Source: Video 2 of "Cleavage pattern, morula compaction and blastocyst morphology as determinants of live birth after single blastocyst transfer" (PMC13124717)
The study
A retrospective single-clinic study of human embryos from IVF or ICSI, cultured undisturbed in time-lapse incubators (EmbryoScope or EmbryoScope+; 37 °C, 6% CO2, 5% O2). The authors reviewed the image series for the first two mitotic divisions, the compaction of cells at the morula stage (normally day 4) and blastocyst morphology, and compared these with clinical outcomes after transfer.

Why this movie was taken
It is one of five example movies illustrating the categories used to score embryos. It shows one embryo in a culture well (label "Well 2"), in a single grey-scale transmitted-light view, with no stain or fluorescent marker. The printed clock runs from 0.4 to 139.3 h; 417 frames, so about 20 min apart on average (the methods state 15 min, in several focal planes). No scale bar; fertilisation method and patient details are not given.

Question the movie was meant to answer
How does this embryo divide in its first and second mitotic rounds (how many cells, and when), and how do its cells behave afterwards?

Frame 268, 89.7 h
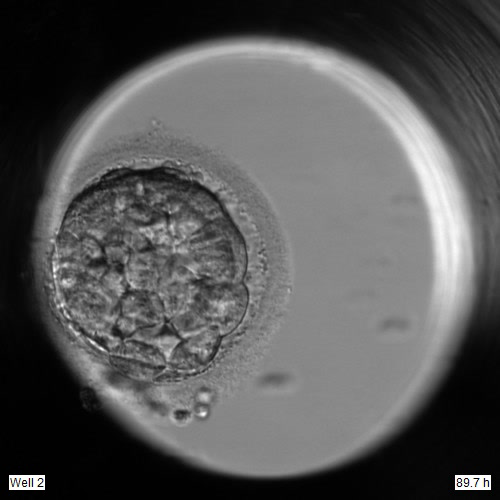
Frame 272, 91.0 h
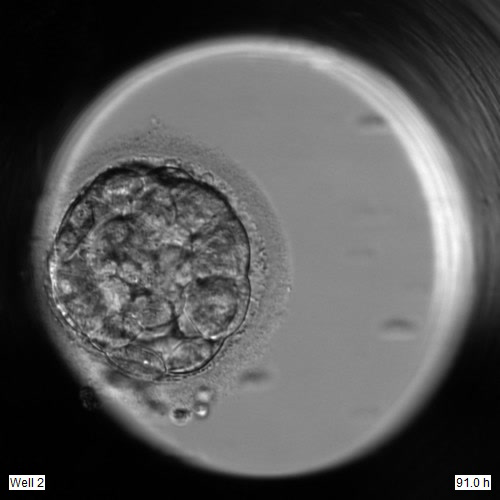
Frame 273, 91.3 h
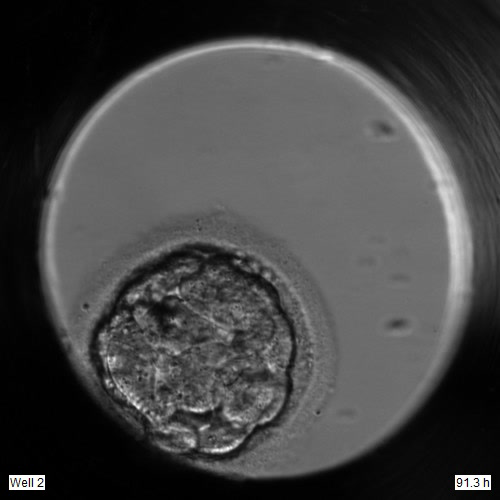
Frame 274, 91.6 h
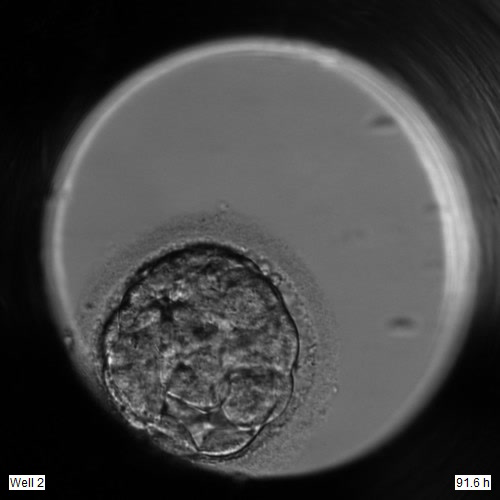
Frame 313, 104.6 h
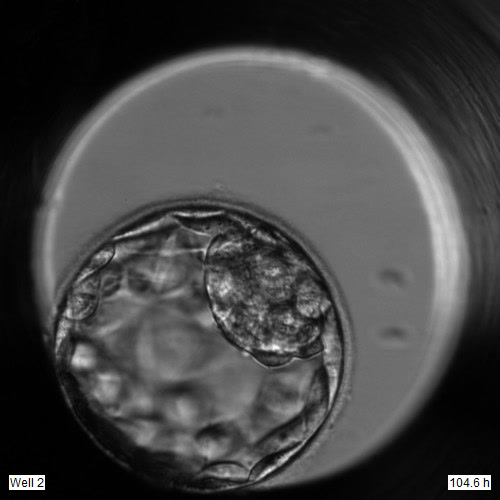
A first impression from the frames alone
The main cavity opens beside cells that were late or incomplete in joining the compacted mass. Seen: marginal cells remain outlined at the lower edge while the rest lies in the compacted mass. An angular gap above two of them is present at 89.7 h, survives displacement at 91.3 h, widens at 91.6 h and becomes an obvious cavity at about 92-94 h. These cells flatten into the outer wall, and the inner cell mass ends up on another side. Inference: weaker cell-cell adhesion beside late-joining cells may be the easiest place for fluid to part contacts, so uneven compaction could bias the embryonic-abembryonic axis. Cells that look excluded could then become trophectoderm.

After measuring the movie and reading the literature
One human embryo's cavity opened beside wall cells
In one human embryo the lasting fluid cavity grew from a cleft above two cells at the lower edge, but other clefts opened about the same time, nobody can tell from this view that those cells were late to compact, and in three other embryos none of the first cavities opened beside an excluded cell.

A human embryo turns from a compact ball into a hollow blastocyst when fluid parts its cells. The first reader saw the cavity open over two cells at the lower edge and proposed that late-compacting cells offer weak contacts where fluid breaks through, fixing the embryo's axis.

That cause needs three tests. Adhesion was not imaged. The ancestry of the two cells cannot be followed: between frames 263 and 267 a lens-shaped cell and a small clear body give way to two cells, and one plane does not show how. The position test came out against it: in 0 of 3 independent embryos did the first cavity open beside an excluded cell (55, 149 and 105 degrees away).

The basic sight is real, in one embryo. A sharp cleft sits above two outlined lower cells from frame 267, moves with the embryo when it is displaced at frame 273, and then widens while those cells flatten into the wall. The detected lower space grew from 85 to 815 px between frames 275 and 279, with one dip. The cleft predates the displacement, so handling did not create it.

It was not the only opening. Upper and left gaps appeared in frames 266-272, and the left was the brightest in 269-272. At frames 249-257 outlined material lay at the left, bottom and right; the right crescent stood out most, yet the lasting cavity opened 63 degrees from it. Outlines were returning all over the embryo by frame 264. The inner cell mass shifted its angle as more fluid spaces opened.

Some evidence favours a weaker version. Video 3's first cavity closed and its lasting one lay about 10 degrees from the excluded cell. But the lasting cavity lay 111-124 degrees away in Video 5 and 42-60 in Video 1, so the count is 1 of 3. Three hand-marked embryos cannot exclude a weak bias.

Video 4 is not another embryo: all 417 frames equal Video 2. Its caption describes full compaction including all cells, against 'incomplete joining'. One file therefore illustrates both a five-cell cleavage error and full compaction, a pairing found in 2.1% of such embryos; a mix-up is possible but unproven.

The paper scores compaction but maps no cavity positions in its text, two figures or supplement. The simplest account is known from mouse: many gaps open and one prevails. That this explains the present embryo is inference. Scoring angles blind, in all stored focal planes and separately for first and lasting cavities, would test the rest.

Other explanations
1. Late-joining, less adhesive cells set the cavity site (about 10%). The needed tests come first: adhesion was not imaged; ancestry of the two cells could not be followed; the position test on first cavities came out against (0 of 3). For: the bottom marginal site at frame 250 and the cleft at 267-268 are 1 degree apart (about 2% for a random angle, but chosen after seeing the result); Video 3's second, lasting cavity lay 7-10 degrees from its excluded cell; a secondary gap in Video 5 frame 669 lay 27 degrees from the right crescent. Against: in the main embryo the right crescent, more clearly outside the mass, was 63 degrees from the cleft; first cavities lay 55 (Video 1), 149 (Video 3) and 105 degrees (Video 5) from the nearest excluded cell, random-angle probabilities 0.76-0.88; Video 5's lasting cavity 111-124 degrees.
2. The cavity began in another focal plane (about 6%). For: several planes were recorded, one is supplied; left and upper gaps coexist. Against: the lower cleft widens steadily to the eye through frames 274-280.
3. The displacement at frame 273 created the cavity (about 4%). Against: cleft already present at 267-268. It could still have affected which gap won; not testable here.

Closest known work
Nearest opened: PMC8445475, theory that summarises the mouse finding of contacts fractured into microlumens that coarsen into one cavity, with local pumping biasing where it ends. Same: several gaps, one prevails near outer cells. Differs: mouse and theory, no late-joining cells. Left as new: only the untested link between late-compacting cells and cavity position in human embryos.
PMC10656516 (opened): vesicles and model; cites Dumortier 2019 for hydraulic fracture and surface-tension gradients positioning the blastocoel. Dumortier 2019 itself not opened (lead only).
PMC13571819 (opened): review, same mouse mechanism.
PMC10772106 (opened) and PMC9883889 (opened): human time-lapse classes of full, excluded and extruded cells versus ploidy and grade; no cavity angle in the passages read.
PMC7571684 (opened, a check, no match for cavity or compaction words): by its abstract, human inner-cell-mass membership follows cleavage order at the fourth division.
PMC8096435 (opened): only its reference list matched.

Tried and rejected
Texture-based gap detection: failed on the small clefts at 267-272; in Video 1 it also picked smooth patches away from the visible first cavity up to frame 615, so only its later readings are used there. Video 4 as another focal plane: rejected, pixel-identical. Following the two lower cells back through frames 263-267: not resolvable. Reading the inner-cell-mass position as proof of a preset axis: rejected, it shifts. Excluded-cell and first-gap angles are hand-marked in one plane, not blind, with sites chosen after the fact; probabilities are descriptive.

